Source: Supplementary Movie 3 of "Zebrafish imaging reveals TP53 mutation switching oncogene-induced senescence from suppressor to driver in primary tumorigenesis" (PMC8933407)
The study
The authors use zebrafish larval skin as a model epithelium. They inject UAS plasmids into one-cell embryos carrying krt4p:gal4, so that scattered skin cells, surrounded by normal cells, express a fluorescent protein alone or with oncogenic proteins. They then follow the behaviour of these cells and their neighbours.

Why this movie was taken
It follows live cells carrying both RasG12V and TP53R175H, a TP53 gain-of-function mutant. It shows the head region of a larva given as 1 dpf, Tg(krt4p:gal4; UAS:EGFP). Red (mKO2) marks the double-mutant cells; the line also carries EGFP in skin cells, but no green is obvious in the supplied frames, which show red over a transmitted-light image. Left panel: wider view; right panel: enlargement of the boxed area. Left scale bar 250 µm; the unlabelled right bar appears to be the same length. Stereomicroscope, 28 °C, every 5 min for about 6 h according to the methods; no clock is printed.

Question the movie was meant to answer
How do the double-mutant cells and the surrounding skin behave over time?

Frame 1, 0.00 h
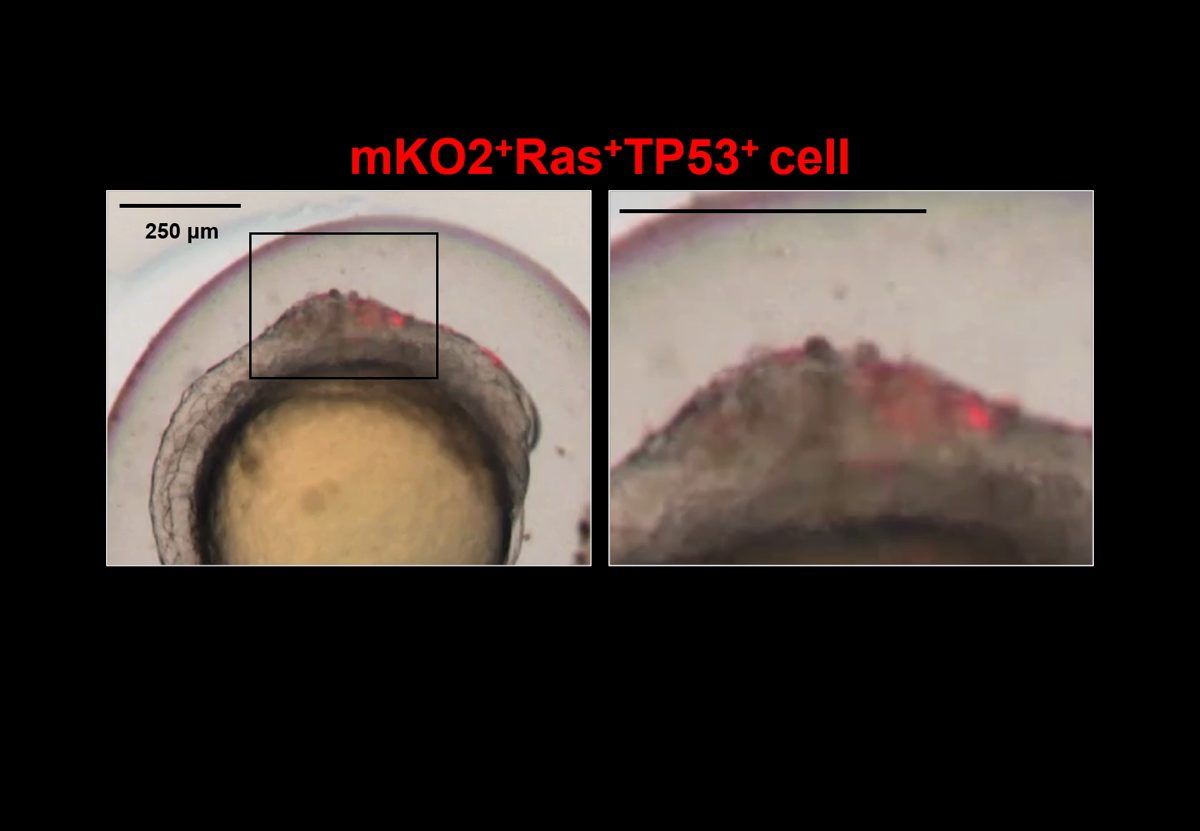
The skin over this embryo's head is a thin epithelial sheet, at this age normally an outer periderm over a basal layer, held together by junctions so that it stays sealed as the head grows. When a cell becomes unfit, its neighbours can close beneath it and push it out without opening a gap. In fish skin, scattered KRasV12 cells can be expelled outward, dive beneath the sheet, or pile into masses (PMC8664939). Here krt4-driven Gal4 switches on the injected UAS plasmid in scattered skin cells. RasG12V, locked in its active state, drives growth and stress signalling, while TP53R175H lacks normal p53 function and may add new activities. The test is whether such cells are removed, persist or multiply, and whether their neighbours stay normal.

The embryo is still inside its chorion, lying over its yolk. mKO2 already marks one strong cell or tight cluster on the slope of the head, a weaker patch beside it, and another spot farther along the surface; weaker expressers could still be invisible. The skin at the crest already forms a broad, uneven mound, roughly 200 µm wide at half its height, with rounded dark bodies protruding from it. These are probably cells leaving or dying, but they lack clear mKO2, so their identity is uncertain and a single frame cannot show extrusion.

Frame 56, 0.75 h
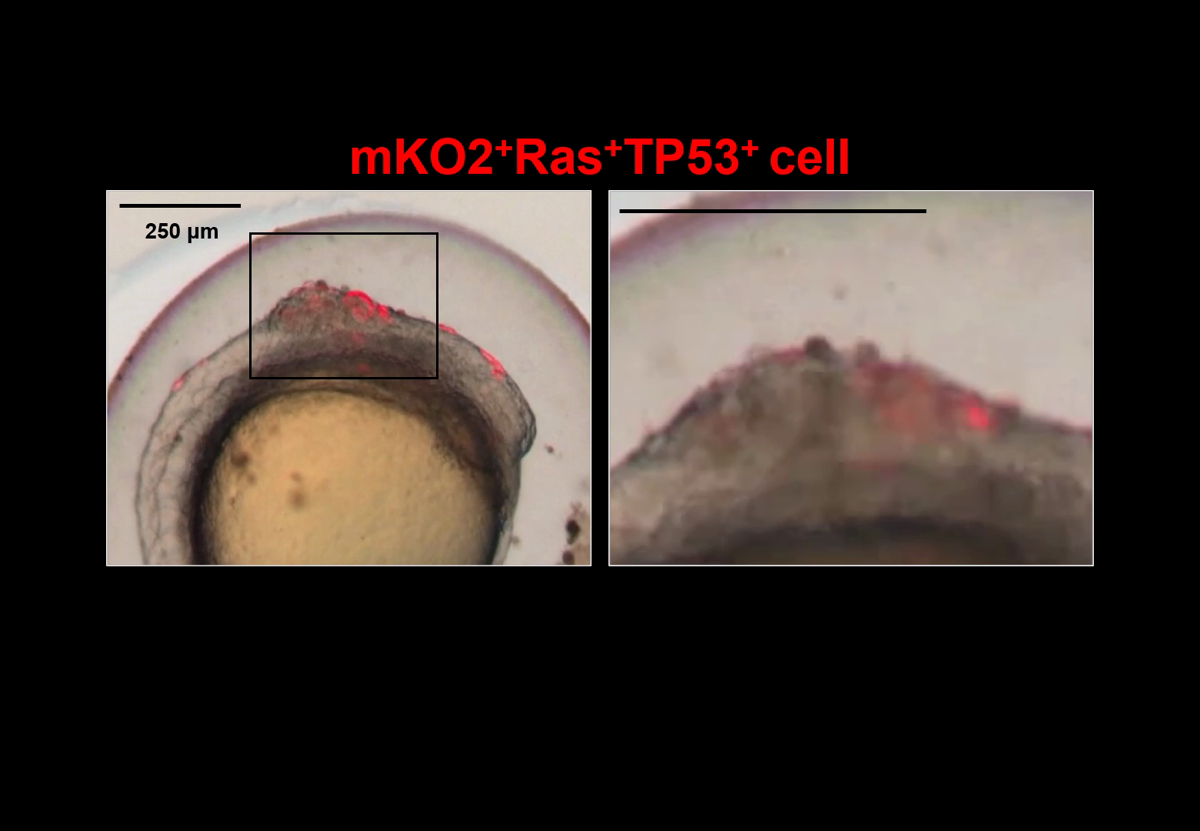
The double-mutant cells are becoming more visible as a population, probably because Gal4-driven mKO2 is still accumulating and maturing, though sharper focus or higher gain may add to it. Signal rises stepwise in cells already marked on the slope of the head and farther along the surface. A separate cell on the opposite flank shows faintly by 0.25 h and clearly by about 0.4 h, as a thin streak flush with the surface. Distant cells brightening together within this interval fits expression better than division or spreading.

The strongest group now resolves into a bright rim around a dimmer interior, with a compact patch beside it, bulging slightly at the skin surface. The rim is roughly 50-60 µm across, so it could outline one broad periderm cell or several rounded cells together. They remain attached, and no labelled cell is seen to detach. The dark bodies at the crest also persist, with mKO2 now beside them, leaving their identity open. The enlarged view has not updated, so only the wide view reports this change.

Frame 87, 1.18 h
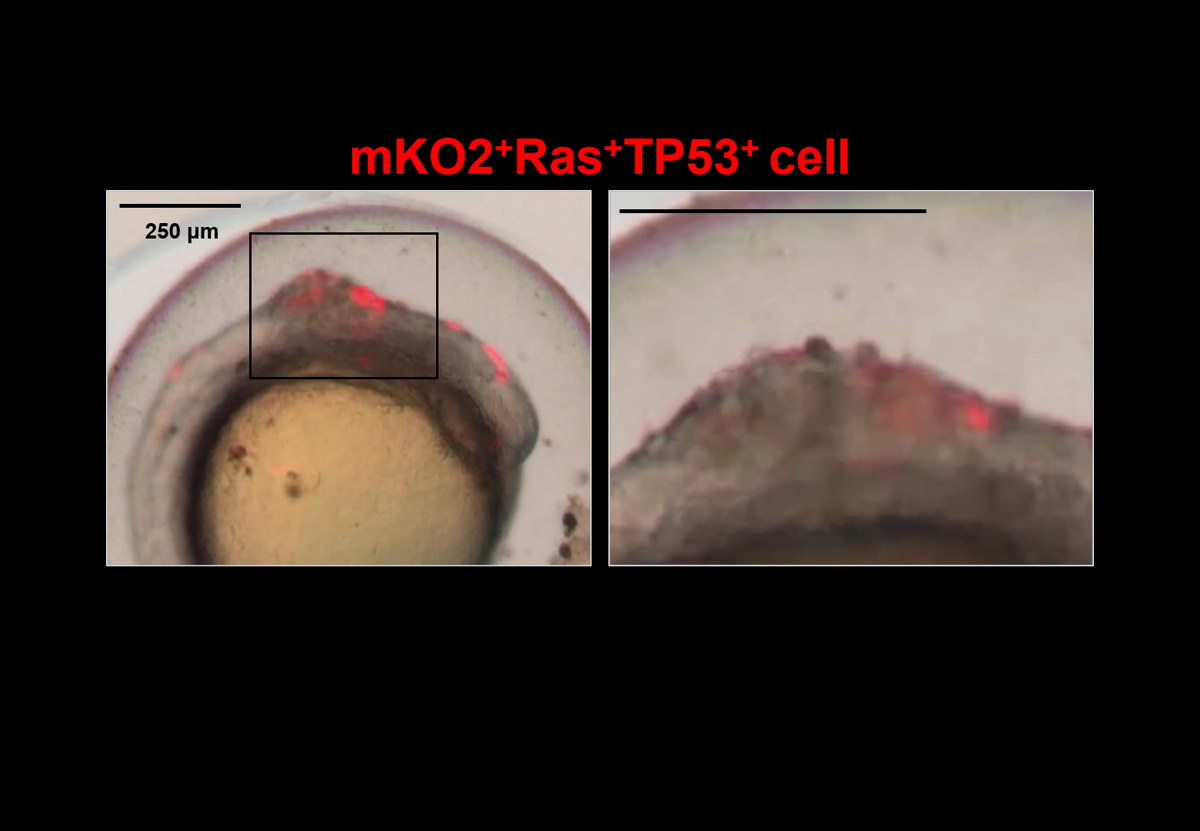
The double-mutant cells stay in the skin through this interval, with no labelled cell leaving and no clear division or spread. The main group on the slope of the head keeps its place beside the crest, and the cells farther along the surface also persist. RasG12V has therefore not triggered their rapid removal in this window, although extrusion can take longer than this.

The main group's rim-and-hollow pattern fills into a solid patch from about 0.96 h, while mKO2 at the crest looks broader. Continued reporter accumulation may contribute, but the body outlines blur over the same frames and mKO2 dips and recovers everywhere at once at about 1.00 and 1.05 h, so focus drift and changing sensitivity could produce much of this, and it cannot be read as cells rounding up or merging. The crest remains raised and uneven, but its dark bodies are now too indistinct to follow individually.

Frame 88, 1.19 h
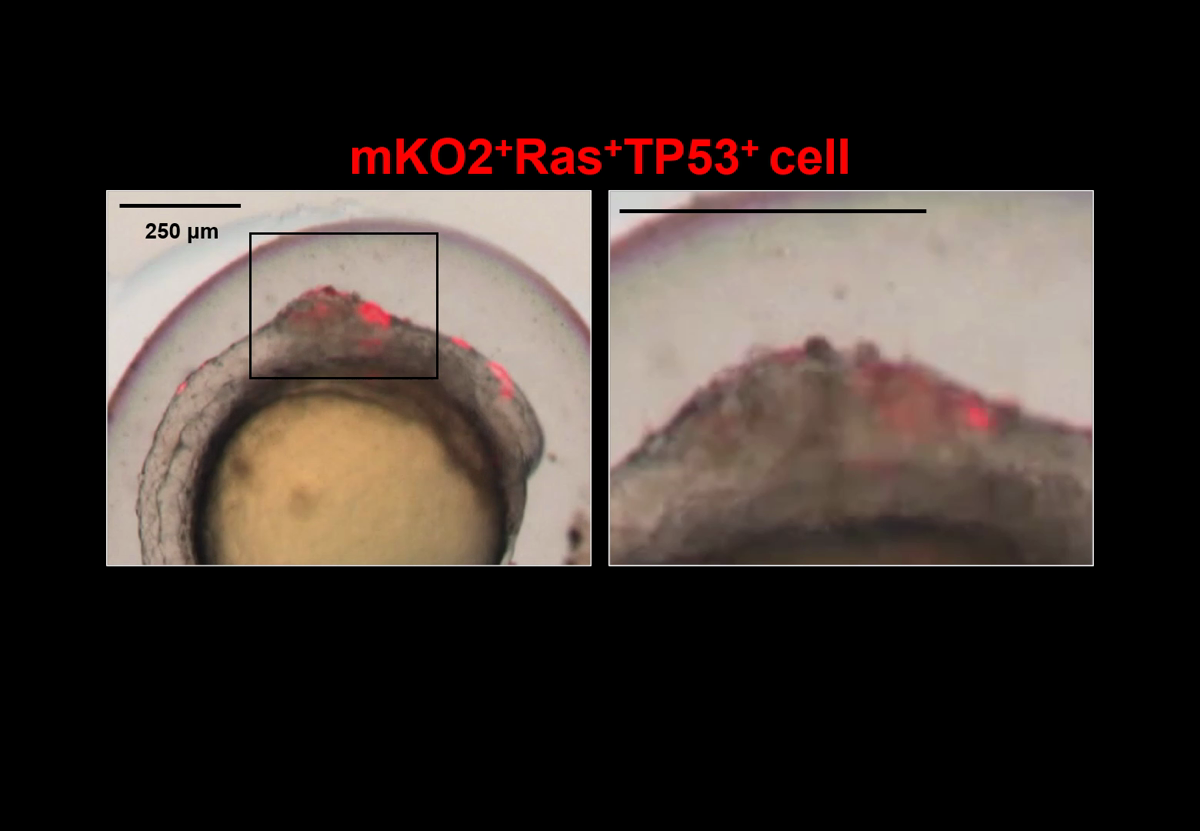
The double-mutant cells stay in the skin, and nothing here shows them responding in the sub-minute step implied by the labels. The marked groups, crest and chorion all shift together while the main group keeps its spacing from the crest, so the sample was repositioned and refocused rather than the cells migrating.

The sharper surface is still informative. Dark rounded bodies stand out at the crest again, so their fading in the last note was focus loss, not clearance. They remain attached to the outline, with mKO2 along the skin beside and beneath them. They could be dying or extruding cells, marked or normal, and no release is seen. On the opposite flank, the blurred mKO2 patches resolve into thin streaks flush with the surface, which fits flattened cells still integrated in the sheet. The main group remains largely solid despite the sharper outline, so focus drift alone may not explain its earlier filling; reporter accumulation remains plausible.

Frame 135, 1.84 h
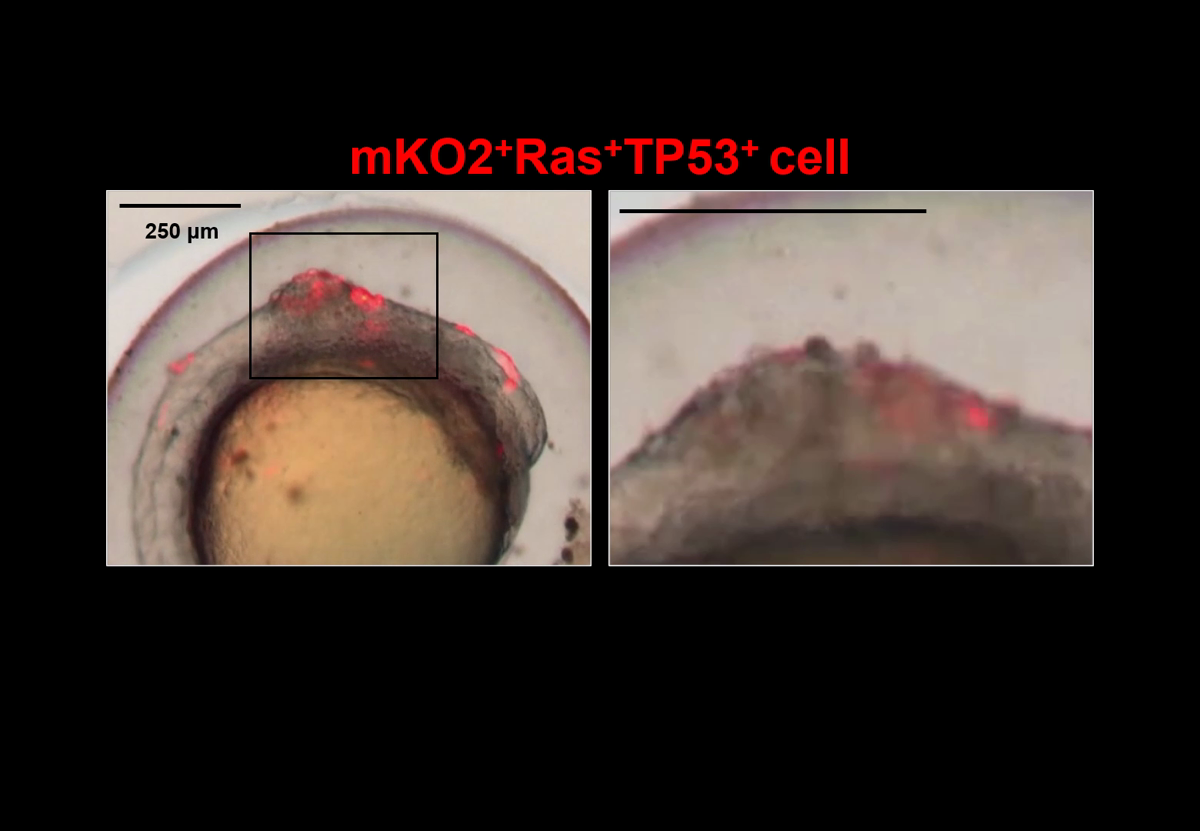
The skin sheds its first body of the movie. A small rounded body, faintly mKO2-positive, sits on the surface just downslope of the main double-mutant group. It stands proud of the sheet by about 1.62 h, has loosened at 1.73 h, and by 1.75 h a blurred body lies free in the fluid inside the chorion. The slow protrusion then quick release fits extrusion, with neighbours possibly closing beneath it; no gap is visible in the outline. Because the freed body looks grey, it could be a mutant cell, a fragment or a dying neighbour, and drifting debris is not fully excluded.

On the opposite flank, a clearly mKO2-positive cell that lay flush with the surface until about 1.64 h begins to bulge: by 1.73 h it is thicker, and by 1.84 h it forms a wedge standing out from the blurred outline. This is apical protrusion of a marked cell, still attached.

Most other double-mutant cells remain. The main group resolves into rounded lobes, making several cells, or one breaking up, likelier than a single flat cell. At the crest, mKO2 outlines bulging profiles, suggesting that some protruding bodies are mutant. Signal there and below the group doubles in the last step, with patches over the yolk appearing together, so that jump is a gain or threshold change.

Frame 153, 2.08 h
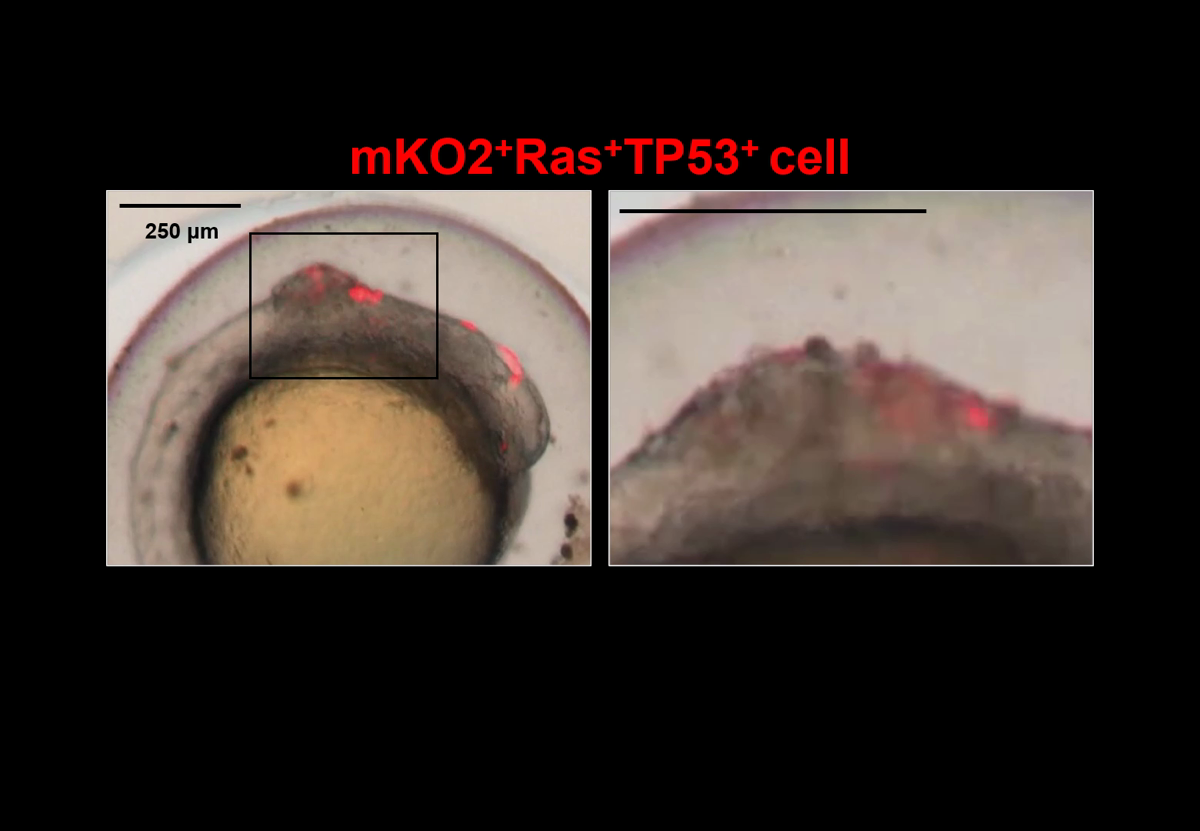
The main double-mutant group shows no convincing change in behaviour: it stays in the skin on the slope of the head, still lobed, and the cells farther along the surface hold their places. The marked cell on the opposite flank remains a protruding wedge, attached to a now blurred outline. No further release is seen. The body in the fluid stays close to where it appeared, and the skin outline beneath it remains continuous, so the sheet has probably kept its seal.

mKO2 falls abruptly at about 2.04 h, returns at 2.05 h, and falls again at 2.08 h, at the crest, below the main group, on the opposite flank and over the yolk in the same steps. This flicker is a gain or threshold change, not cell death or extrusion. What survives the lower sensitivity is the main group, a few crest profiles and the cells farther along, probably the strongest expressers. The crest remains raised.

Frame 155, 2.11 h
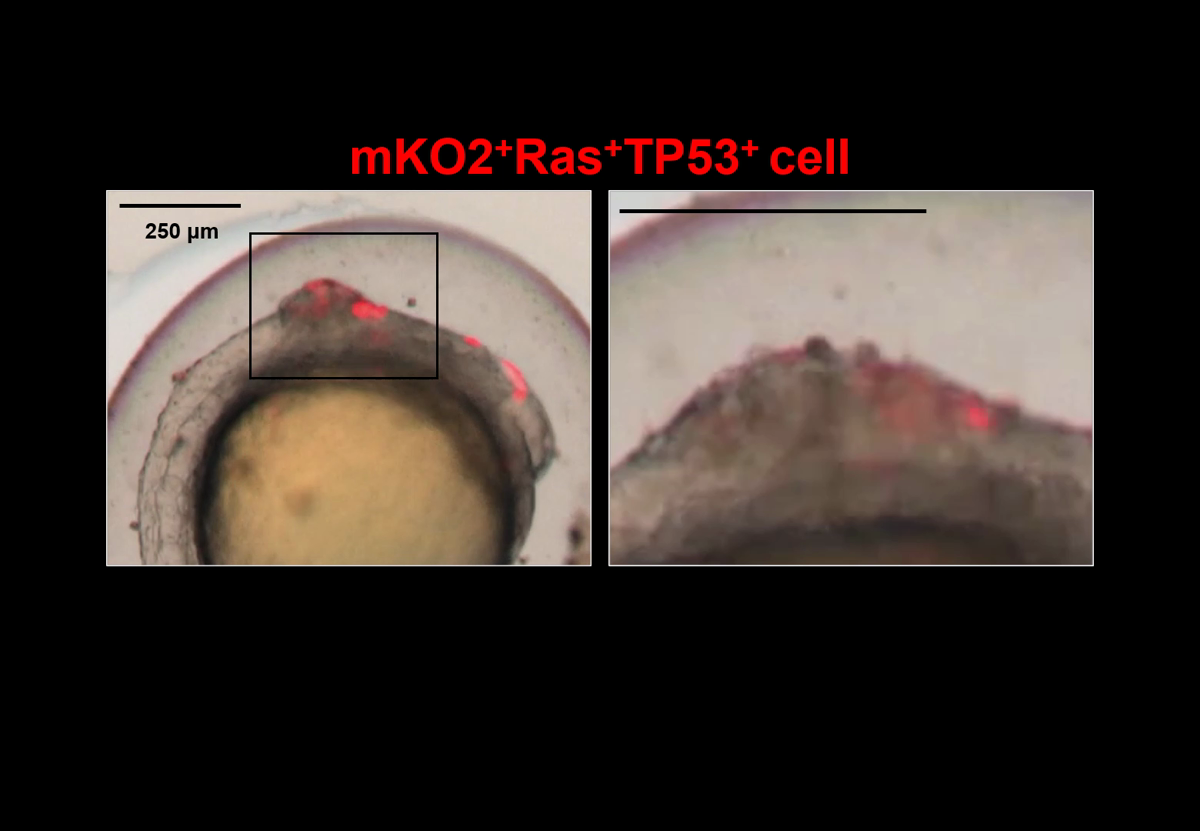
The double-mutant cells persist in the skin, and this short step brings a change of focus and position that shows more clearly what the cells have been doing. The main group stays on the slope as a solid, lobed patch, and the two groups farther along keep their spacing from it. mKO2 regains some strength at the crest, below the group and on the opposite flank, which supports reading the earlier drop as imaging rather than cell loss.

The refocus sharpens the body shed near the main group: it is compact, rounded, roughly 15-20 µm across and clear of an unbroken skin outline. That size fits one whole extruded cell better than a small fragment, but with little obvious mKO2 it could still be a normal neighbour or one that has lost its reporter.

On the opposite flank, the cell that was flush at 1.19 h and wedge-shaped from 1.84 h now appears in focus as a knobbly, mKO2-positive body standing out from the outline. Because the change from flat to raised was followed over many frames, this cell has protruded from the sheet and is probably being extruded, while the marked streak beside it stays flat.

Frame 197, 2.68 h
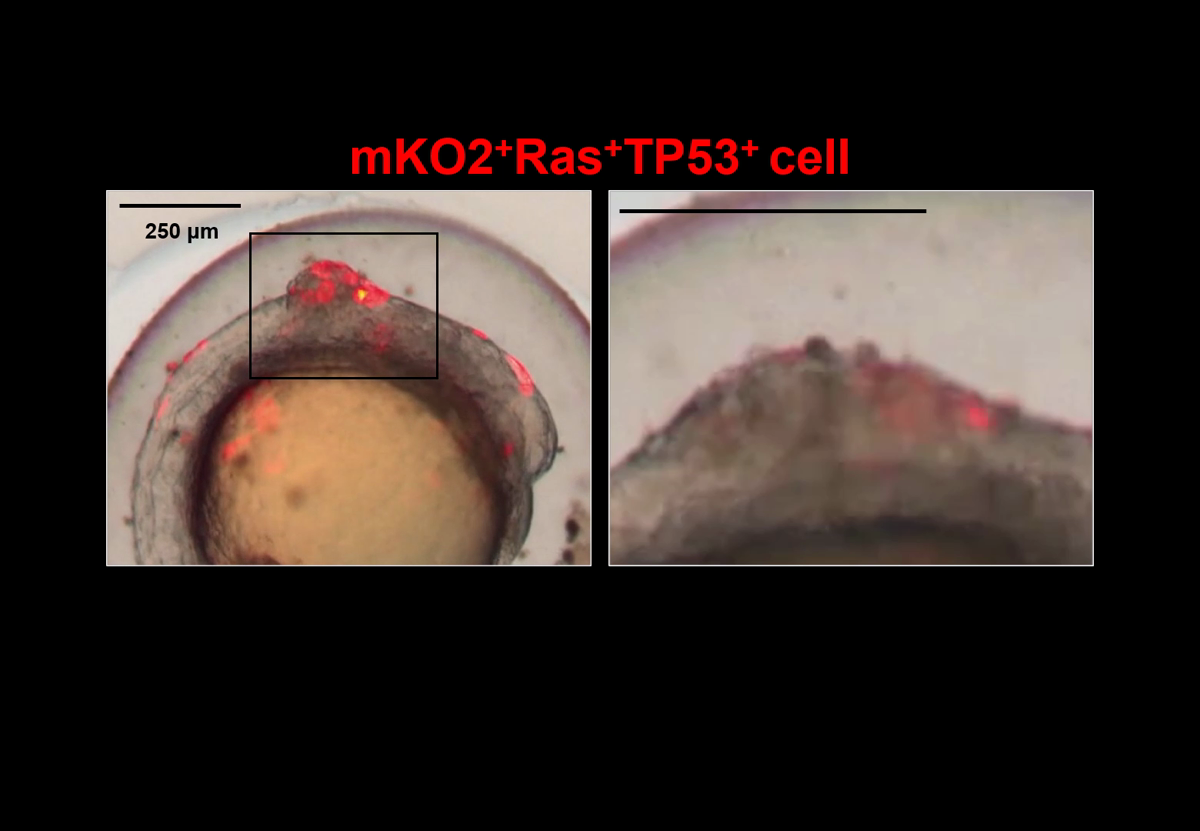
The double-mutant cells persist as raised clusters, and the marked cell on the opposite flank completes its rounding: the knob becomes a ball roughly 20-25 µm across, perched on the outline with mKO2 still clear, while flat marked streaks remain beside it. It has not been released.

The labelled mosaic proves more extensive than the lower signal had shown. mKO2 surges and drops several times, at the crest, on both flanks and over the yolk together: up at about 2.18 h, down for most of 2.25-2.36 h, up at 2.38 h and briefly down at 2.55 h. This fits gain or threshold changes, not proliferation or spread. The bright core in the main group comes and goes with these surges, so it is probably saturation rather than EGFP. The strongest frames still gain marked area, so some reporter accumulation is likely underneath.

The crest resolves into rounded mKO2-positive lobes, so much of this bulge probably consists of mutant cells that are piled up or poorly flattened. Its outer side is steep and the mound narrower than at the start. Small grey bodies sit just off its surface from about 2.30 h; they may be loosening cells or debris, but no release is seen. The shed body stays nearby with a faint reddish tint. Discrete, stable patches over the yolk may mark mutant cells in its skin covering, although yolk autofluorescence remains possible.

